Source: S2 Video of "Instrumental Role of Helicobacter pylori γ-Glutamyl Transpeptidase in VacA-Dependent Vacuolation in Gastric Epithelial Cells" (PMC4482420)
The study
The authors co-culture human gastric epithelial cells with the bacterium Helicobacter pylori and ask whether a secreted bacterial enzyme, γ-glutamyl transpeptidase (GGT), has any part in the formation of cytoplasmic vacuoles in the host cells. They compare the parental strain (88-3887) with mutants lacking single genes.

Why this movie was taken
It is one of three live recordings (parental strain, ggt mutant, uninfected). This one shows AGS cells, a human gastric adenocarcinoma line, infected with the ggt-deletion mutant (Δggt) at a multiplicity of infection given as 1:100. Single panel, phase contrast, no fluorescent marker or dye; grey levels are optical contrast only. Cells were plated 24 h before infection and kept at 37°C with 5% CO2 in a Nikon Biostation IMQ. One image every 5 min for 24 h; printed clock in hours:minutes:seconds, 00:00:00 to 24:00:00, timed from the start of infection. Scale bar 20 µm.

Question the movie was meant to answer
Does the look of the cells, including any vacuoles (their number, size and position), change over 24 h with this mutant, and if so when?

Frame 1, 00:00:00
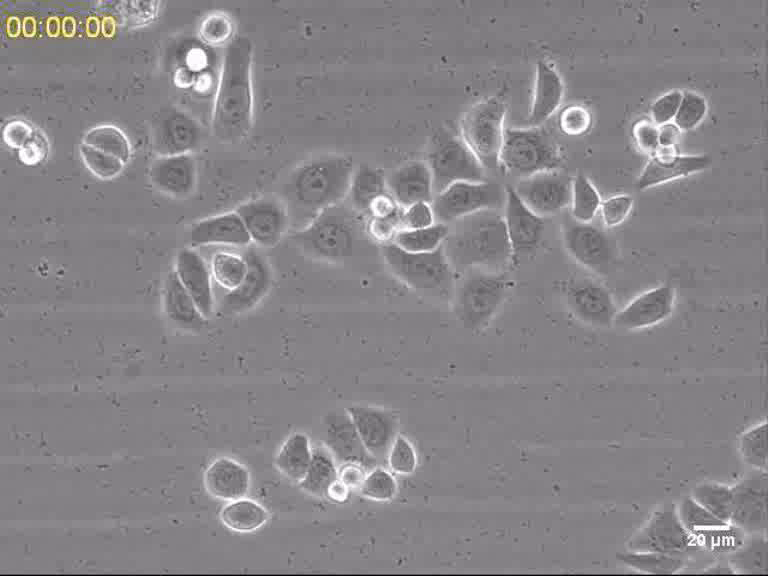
These AGS cells, a gastric epithelial cancer line, are at their baseline: spread, attached and without obvious vacuoles. They form loose islands with free space around them, and many flattened cells show a nucleus with dark nucleoli in fairly even cytoplasm. Two cells pressed together along a straight boundary are probably recently divided daughters. Isolated round, refractile cells could be in mitosis or weakly attached. The clusters of small bright spheres could be dividing, loosely attached or dying cells, and one image cannot separate these; all were present before bacteria could have had much effect.

In other work, the H. pylori toxin VacA enters host cells and forms anion channels in late endosomal membranes. Weak bases such as ammonia become protonated and trapped in these acidic compartments, water follows, and they swell into vacuoles [PMC10821523]. Bacterial urease supplies ammonia, and GGT can supply more by hydrolysing glutamine. This mutant lacks GGT but should retain VacA and urease, so the recording tests whether vacuoles still form without GGT's contribution, and when; attribution to GGT needs the parental and uninfected movies.

Specks scattered between the cells may include bacteria, but they cannot be told from debris here, nor can attachment be judged. Fine vesicles could also go unseen at this resolution.

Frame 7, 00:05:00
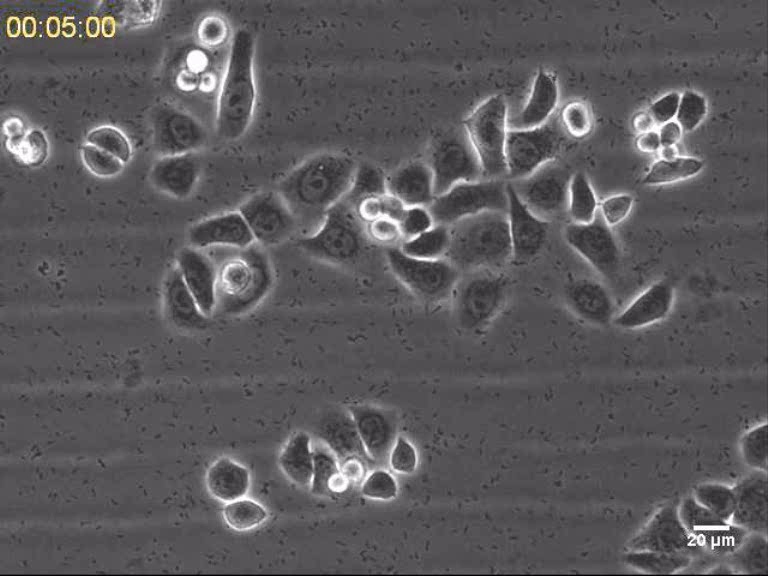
The AGS cells are adjusting their shape and adhesion, but no vacuoles have appeared. The small angular cell lying against a spread neighbour has rounded up, the tapered cell below the cluster at the island's far edge has shortened, and the elongated cell has narrowed. Retraction this quick probably reflects actomyosin contraction and loosened adhesions. Settling after inoculation or medium change is at least as likely as a bacterial effect, and many neighbours have kept their outlines and nucleoli. The darker cytoplasm comes with a darker background, so it is probably an illumination or focus change rather than condensation.

The earlier caution about the specks can be relaxed: many now resolve as short dark rods a few micrometres long, the size expected of H. pylori. They lie across the open substrate as well as near cells, with no clear gathering at cell borders. Five minutes is probably too short for visible toxin-driven vacuolation, so its absence says nothing yet about GGT.

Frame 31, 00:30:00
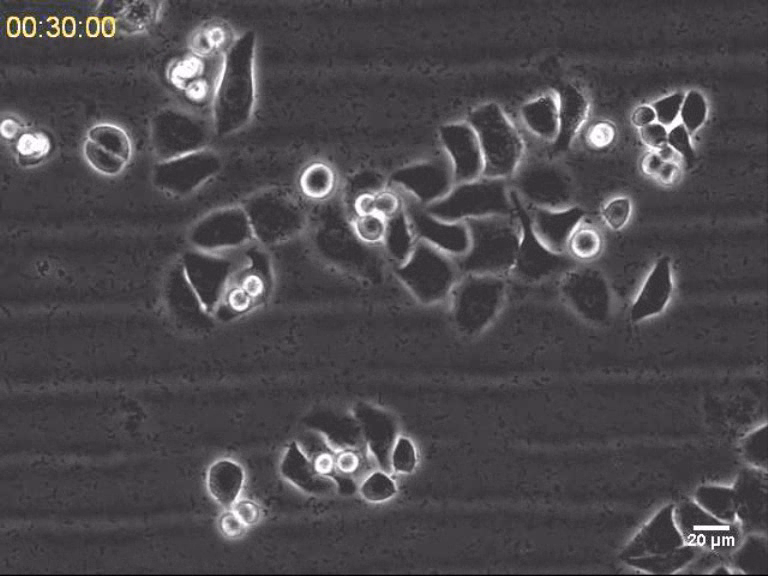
The AGS cells are still proliferating and rearranging, with no obvious vacuoles. Two spread cells, the large one with the prominent nucleolus and another at the island's far side, have drawn in and become refractile spheres, as expected on entering mitosis, when cortical actomyosin tightens and adhesions loosen. The lower cell of the isolated pair rounded and is now two spheres. The rounded cell against its spread neighbour has also become a doublet, so its earlier rounding was probably mitotic rather than settling or infection-driven retraction. The oval refractile cell became a doublet too, but now appears as one sphere; overlap or failed cytokinesis could explain this.

Elsewhere, cells slide past neighbours and reshape their contacts, so the cytoskeleton remains active. Some rods lie along cell margins, but adhesion is not established. Nucleoli are harder to see as overall contrast darkens, so small vacuoles could be missed. Any toxin-driven swelling is still below detection at 30 minutes.

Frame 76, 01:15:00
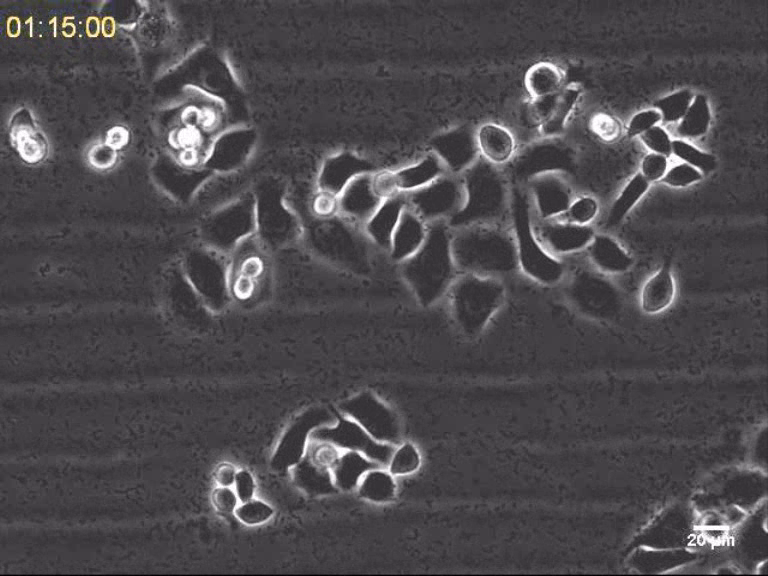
The AGS cells are completing mitosis and re-spreading, still with no obvious vacuoles. The two refractile spheres thought to be entering mitosis each split into a pair, by 40 and 50 minutes, confirming that reading. One daughter of the sphere between the islands has already flattened into the neighbouring group, while its sister remains round, so adhesion recovers at different rates. In the isolated pair, the upper cell has rounded and divided as well, and with the lower cell's flattened daughters the pair is now four. Daughters probably spread as cortical tension falls and focal adhesions re-form.

Re-spreading is not always prompt. The bright doublet on the left island has not flattened in 45 minutes; its daughters may be slow to re-attach, although loose or dying cells remain possible. The straight-bordered pair drew in from about 0:50 and is now two small refractile spheres. Sisters rounding almost together would fit mitotic entry at the same point of the cycle; retraction is an alternative until they cleave.

The bacteria have not visibly halted division at 75 minutes; whether they slow it needs the uninfected movie.

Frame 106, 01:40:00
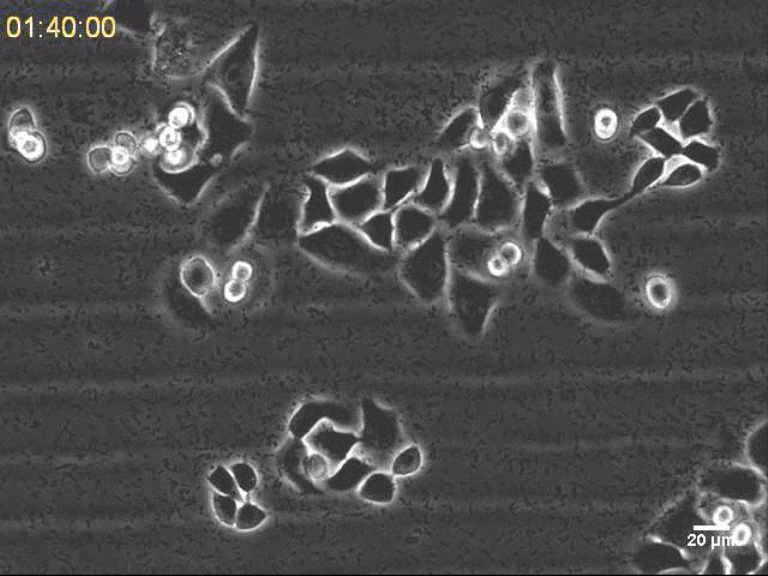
The AGS cells are still cycling and rearranging, with no clear vacuoles at 100 minutes. The long club-shaped cell in the main island pulled in its tail within 5 minutes, was a refractile sphere by 1:30 and is now a doublet, a sequence that fits mitotic rounding followed by cytokinesis. The oval cell on that island's upper edge also rounded and now appears as two small spheres. The isolated teardrop cell has rounded without dividing, so its fate is open.

Recovery runs alongside: the large round cell at the island's top edge flattened into a tall, narrow cell in about 10 minutes, and the four-cell group has spread into a compact cluster, probably by rebuilding adhesions.

The straight-bordered pair became several lobes by 1:20, some now flatter, as expected if both cells cleaved within minutes of each other; blebbing is not excluded while the lobes overlap. The left-island doublet still has not spread. The round body in the lower island is probably an overlying cell rather than a vacuole.

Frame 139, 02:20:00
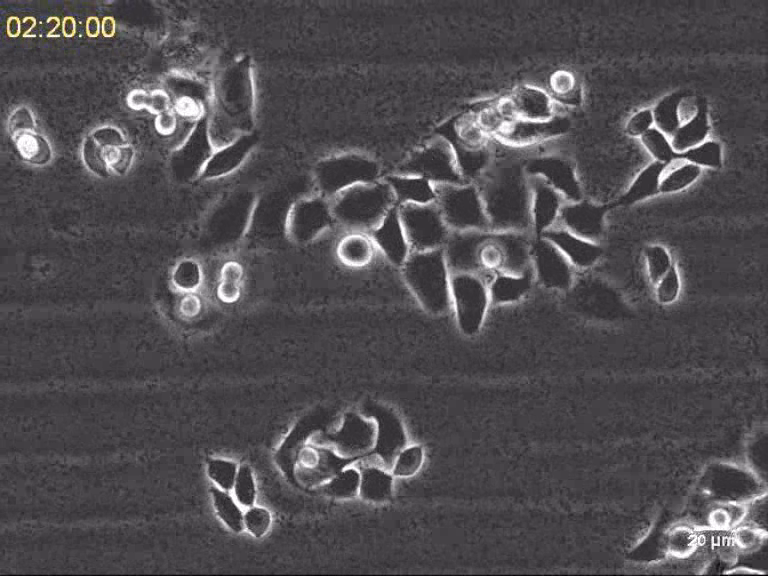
The AGS cells are still dividing and reshaping, and no clear vacuoles have formed by 2:20. The isolated teardrop cell, whose fate was open, was a doublet by 1:50 and is now two elongated, spread daughters, so its rounding was mitotic. The straight-bordered pair has settled into a tight group of about four cells, most of them flattened and one still refractile, so both of its cells probably divided. One daughter of the club-shaped cell flattened between its neighbours by about 2:05 while its sister stays round, again showing unequal recovery of adhesion. The broad cell on the main island's lower border drew in between 2:05 and 2:15 and is now a tight refractile sphere, probably entering mitosis.

The tall cell on the upper edge contracted into a dome, then stretched out beside the overlying spheres. Its dark granular centre while contracted was probably thick cytoplasm, not a vacuole.

The single sphere nearby has moved to this island with a small flattened cell beneath it, favouring overlapping daughters over the failed cytokinesis I suggested. The left-island doublet remains unspread. Continued division and re-spreading argue against widespread early toxicity, but say nothing yet about GGT.

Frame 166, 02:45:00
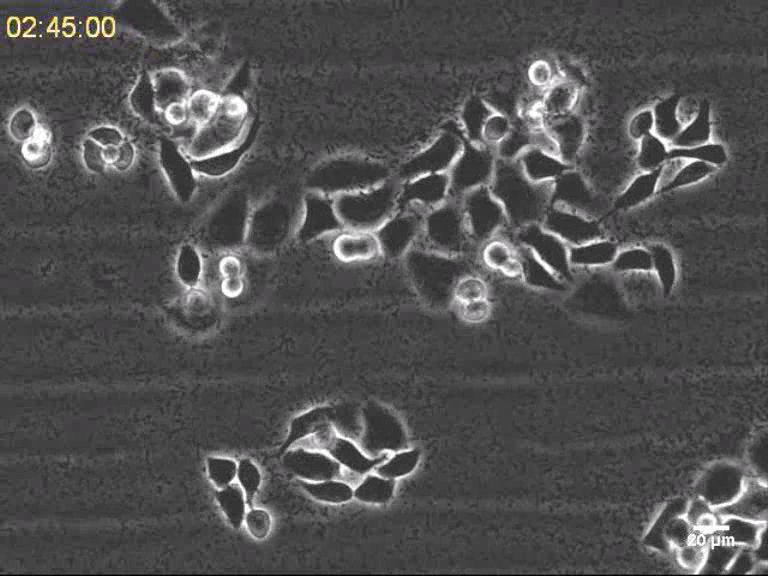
The AGS cells are still progressing through mitosis at 2:45, with no clear vacuoles. The tight sphere on the main island's lower border stayed round until 2:40 and is now a doublet, confirming the mitotic reading. The elongated cell at that island's lower tip rounded by 2:30 and is cleaving only 15 minutes later, so its division machinery works briskly despite infection.

The broad cell carrying the small round body contracted abruptly between 2:30 and 2:35. Its unequal doublet is probably this newly rounded cell plus its smaller passenger, not completed cytokinesis.

The teardrop cell's daughters have moved apart and reached the main island, probably through lamellipodial crawling and new cell contacts. In the lower island, the round body shifted and lost its outline as dark, flattened cells appeared around it, favouring an overlying cell over a vacuole. The ring-like body on the upper edge is probably also an overlying cell. Any GGT-independent vacuolation remains undetected.

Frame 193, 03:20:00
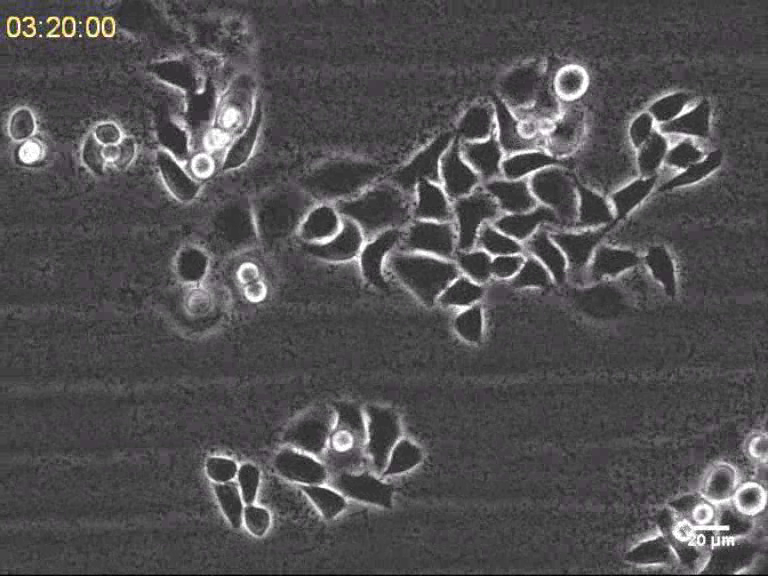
The AGS cells are finishing divisions and returning their daughters to the sheet, with no clear vacuoles at 3:20. Both cleaving cells on the main island separated by 2:55, and their daughters were largely flattened by 3:05, so cortical relaxation and re-adhesion are quick here. The unequal doublet became two similar spheres plus the small passenger by 2:55, which supports a rounded, dividing cell carrying another. The passenger lost its refractility and probably joined the sheet between 3:15 and 3:20.

The ring-like body on the upper edge flattened between its neighbours by 2:55, confirming an overlying cell. The round outline now at the island's left end is not a vacuole either: an angular cell contracted there from about 3:10, perhaps entering mitosis. A large refractile sphere on the upper edge is a likelier mitotic entry.

In the lower island, a small refractile sphere has reappeared, probably an overlying cell rounding or dying. The left-island doublet remains unspread.

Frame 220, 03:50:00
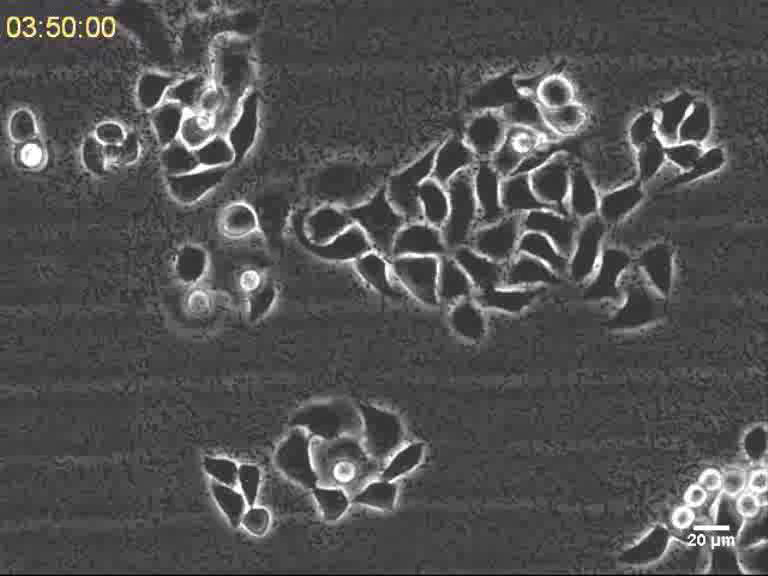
The AGS cells are still dividing and re-spreading, with no clear vacuoles at 3:50. In the island by the scale bar, the large refractile spheres were replaced from about 3:35 by a row of smaller ones, as expected if neighbouring cells completed cytokinesis close together, although crowding hides the pairings. The left-island doublet is spreading at last: one of its two spheres lost refractility from 3:30 and was a flat, angular cell by 3:40, while its sister stays round. They are therefore living cells, most likely daughters that took about three hours to rebuild adhesion, not a dying pair. The faint spread cell above them contracted into a dome by 3:45 to 3:50, perhaps entering mitosis.

The upper-edge sphere has not visibly divided: its new partner is the flat neighbour, which rounded by 3:25 and moved against it. The cell at the main island's left end became angular again without dividing, so its rounding was not mitotic.

In the cluster at the left island's top, several bright spheres also lost refractility as flat cells appeared there. The lower island's small sphere shifted as cells rearranged beneath it, again favouring an overlying cell over a vacuole.

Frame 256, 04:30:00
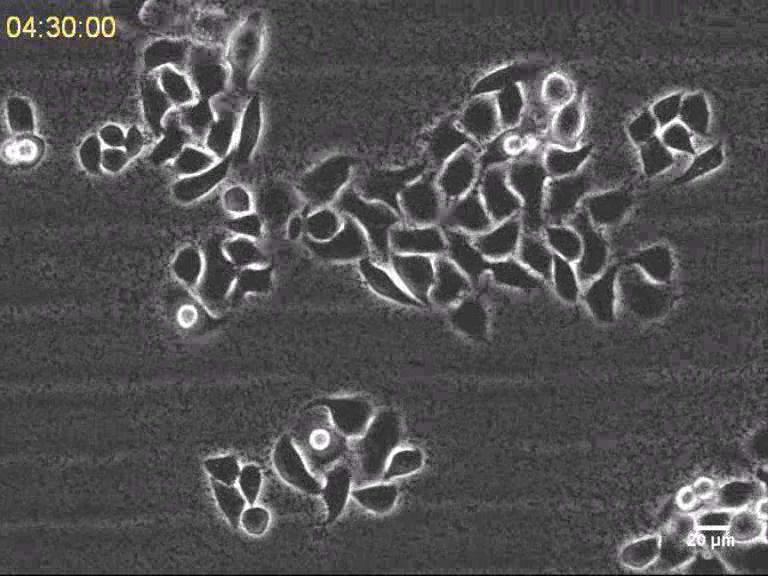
The AGS cells are re-spreading more than they are rounding, and no clear vacuoles have appeared by 4:30. The dome between the left and main islands was two-lobed by 4:10, confirming mitosis. One daughter has since flattened while the other stays round. Below them, the remaining sphere of the long-lived doublet lost its outline by about 4:20 and flattened cells occupy its place, so both members probably spread. Beside the scale bar, fewer refractile spheres remain and flattened cells lie nearby, as expected if new daughters are rebuilding substrate adhesions.

The upper-edge spheres slid over one another, then separated; one has elongated. Neither clearly divided, so my mitotic reading of the larger sphere is weaker. The small bright body next to them became a doublet, but its small size makes an overlying or dying cell at least as likely as division.

The refractile cluster at the left island's top flattened into many spread cells by about 4:15, so most of those bodies were alive. In the lower island, the small sphere travelled across the group, supporting an overlying cell. The round outline at the main island's left end is probably that contractile cell rounding again, not a vacuole.

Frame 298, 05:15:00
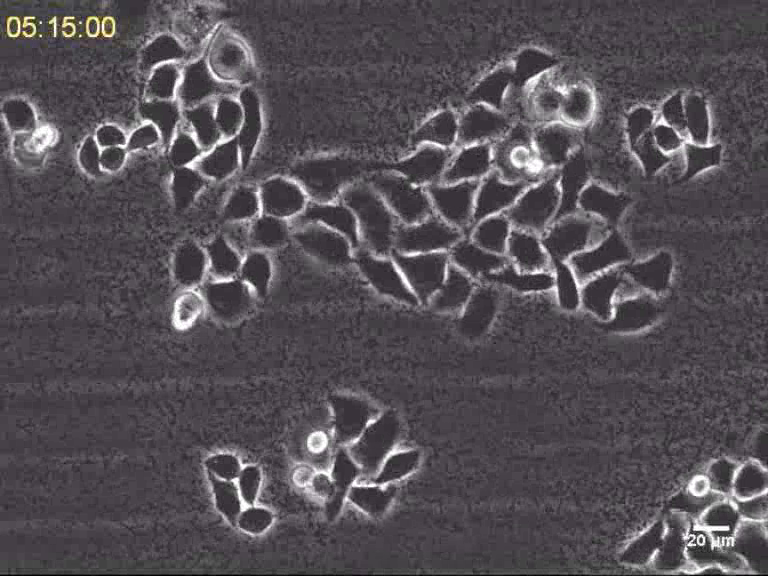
The AGS cells are still dividing and closing gaps in the sheet, with no clear vacuoles at 5:15. In the lower island, the crescent-shaped cell on the outer edge contracted, was refractile by 5:00 and is now two small rounded bodies, probably a fast mitosis, although the two differ in brightness. The slower daughter between the left and main islands flattened by about 4:50, and neighbouring cells now link the two groups.

On the upper edge, the two spheres traded refractility, then formed a figure-of-eight by 5:00. This could be cytokinesis or the flatter neighbour rounding again. The small bright doublet merged and separated, so overlapping loose or dying cells now fit better than division.

The round outline at the main island's left end disappeared as cells elongated, confirming it was not a vacuole; a ring on the right side was similarly short-lived. The left island's tall cell has become a dome, perhaps entering mitosis; its ring-like centre is probably the nucleus or thick cytoplasm.

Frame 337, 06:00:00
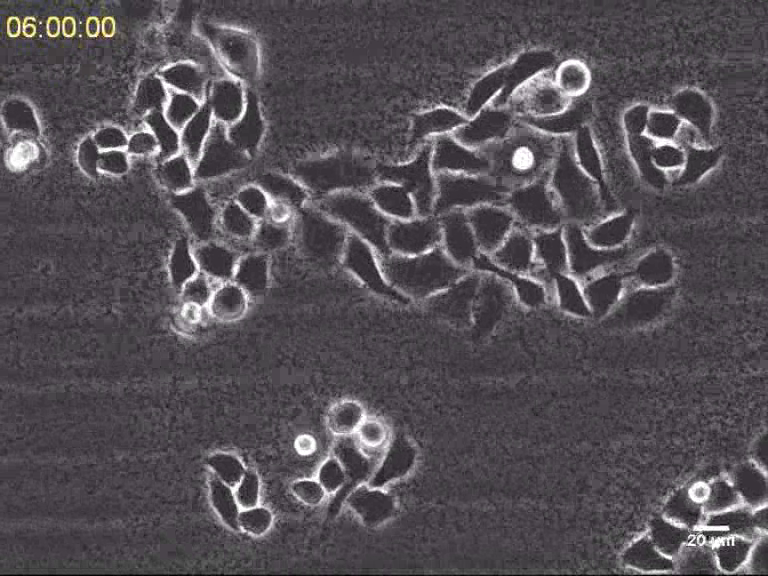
The AGS cells are still cycling and re-spreading, with no clear vacuoles at 6:00. In the lower island, the two small bodies from the crescent-shaped cell have flattened into neighbouring cells, supporting mitosis. At its top, two adjacent cells contracted by 5:50 and are now refractile spheres, probably entering mitosis, although cleavage of one cell is possible. The cell linking the left and main islands rounded by 5:30 and was two-lobed by about 5:45 to 5:50, probably cytokinesis, but crowding obscures the daughters.

The left island's dome became angular by 5:20 and kept alternating between domed and spread, so my mitotic reading was wrong; fluctuating actomyosin tension fits better. On the upper edge, one half of the figure-of-eight flattened by 5:20 while the other stays round, favouring reversible rounding of the neighbour over cytokinesis. The small doublet beside it became one compact, intensely refractile body by 5:50. One sphere lying over the other would look the same as a dying cell condensing, so this isolated change does not show bacterial toxicity.

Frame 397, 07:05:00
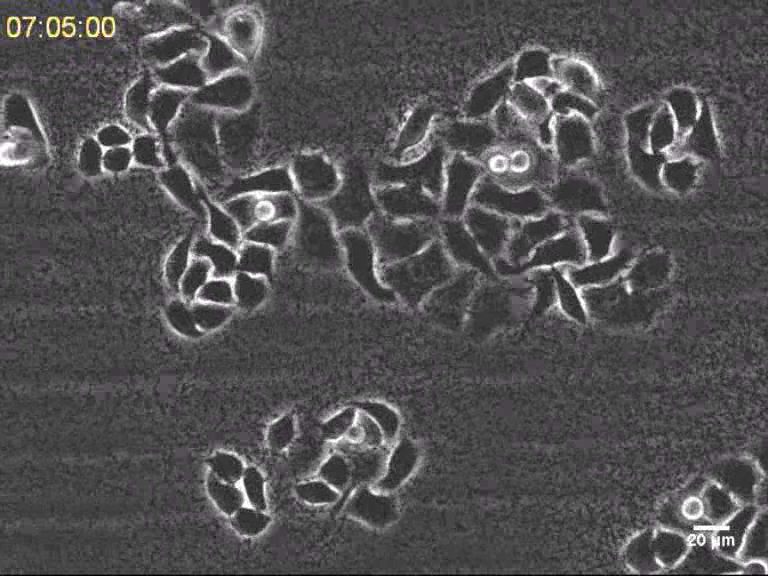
The AGS cells are completing divisions and packing their daughters into the islands, still with no clear vacuoles at 7:05. Both rounded cells at the lower island's top gave two rounded daughters by 6:20, confirming mitosis; these had largely flattened by 6:40. The large sphere at the left island's lower end became smaller bodies and then spread cells, probably by the same route.

The small isolated sphere beside the lower island lost refractility from about 6:40 and is now a spread, angular cell. It was therefore alive and could rebuild adhesions. On the upper edge, the large sphere finally flattened without an obvious division, further weakening my mitotic reading. The intensely refractile body nearby has been two separate spheres again since about 6:45, so one had probably been lying over the other.

Faint single rings in a few thinly spread cells are nucleus-sized, so they are probably nuclear outlines rather than early vacuoles.

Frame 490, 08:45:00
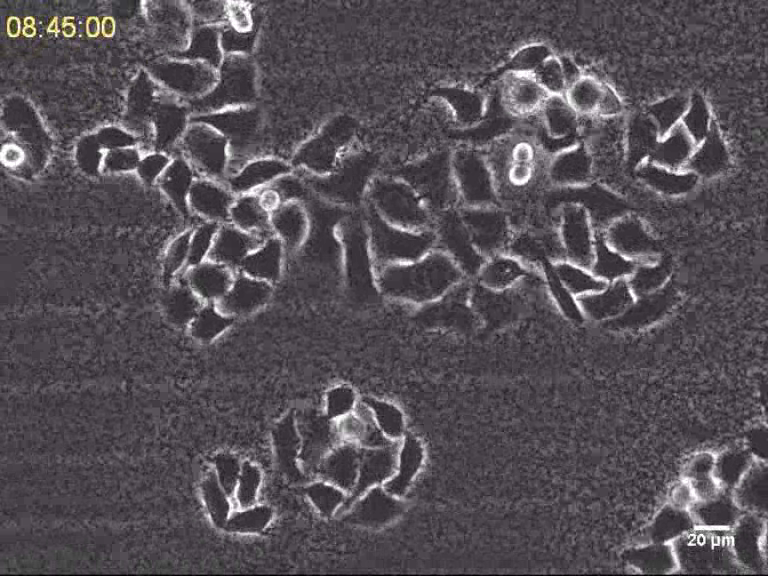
The AGS cells are still completing divisions and closing their islands, with no clear vacuolation at 8:45, while the bacteria around them are probably multiplying. The open substrate has filled with fine dark specks: they covered about 2% of cell-free areas at 3:00 and about 9% by 8:00, so each host cell now faces a larger dose of any secreted factor than at the start. Single rods can no longer be followed.

On the main island's upper right side, a spread cell contracted into a dome by 7:20, was a refractile pair by 7:40 and had two flattened daughters in its place by 8:15. Cytokinesis and re-adhesion therefore remain fast after eight hours with the Δggt bacteria. Another cell on that edge rounded by 8:15 and remains round, perhaps entering mitosis. Its domed neighbour looks granular around a dark centre, more likely thick cytoplasm around a nucleus than vacuoles.

A lens-shaped cell near the lower border has held a few small bright inclusions since about 7:55. These could be lipid droplets, endosomes or very early vacuoles, but one cell shows no general response.

The isolated angular cell has elongated and joined the lower island, probably by crawling and forming contacts. The small paired spheres on the main island have turned but never spread, so loosely attached or dying cells remain likely.

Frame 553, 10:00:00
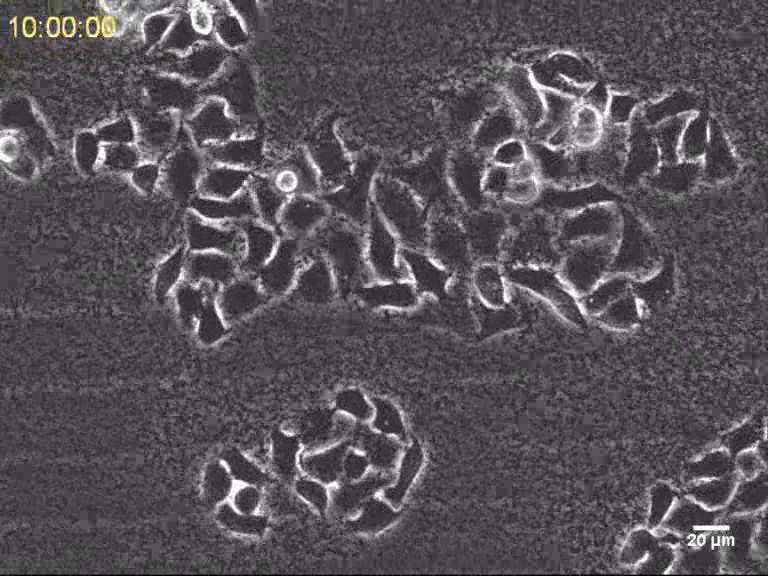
The AGS cells are still dividing, re-spreading and closing the gap between the left and main islands, with no clear vacuolation at 10:00. The broad cell on the main island's lower border rounded by 9:00, was a pair by 9:15 and had flattened daughters by 9:40, so rounding, cytokinesis and re-adhesion remain quick.

The lens-shaped cell beside it rounded by 9:00, spread, then rounded again by 9:40 without dividing, probably through fluctuating actomyosin tension. Its few inclusions have not clearly grown or multiplied, which weakens the early-vacuole reading.

On the upper right edge, the granular dome flattened by 9:50 with no obvious division, supporting thick cytoplasm. The other rounded cell is still up and now oval, so mitosis is unconfirmed.

The long-lived paired spheres lost refractility after 9:25 as a cell contracted around or beneath them. The lobes and dark disc there are probably overlapping cells, some perhaps spreading at last, which weakens my dying-cell reading; a vacuole cannot be excluded.

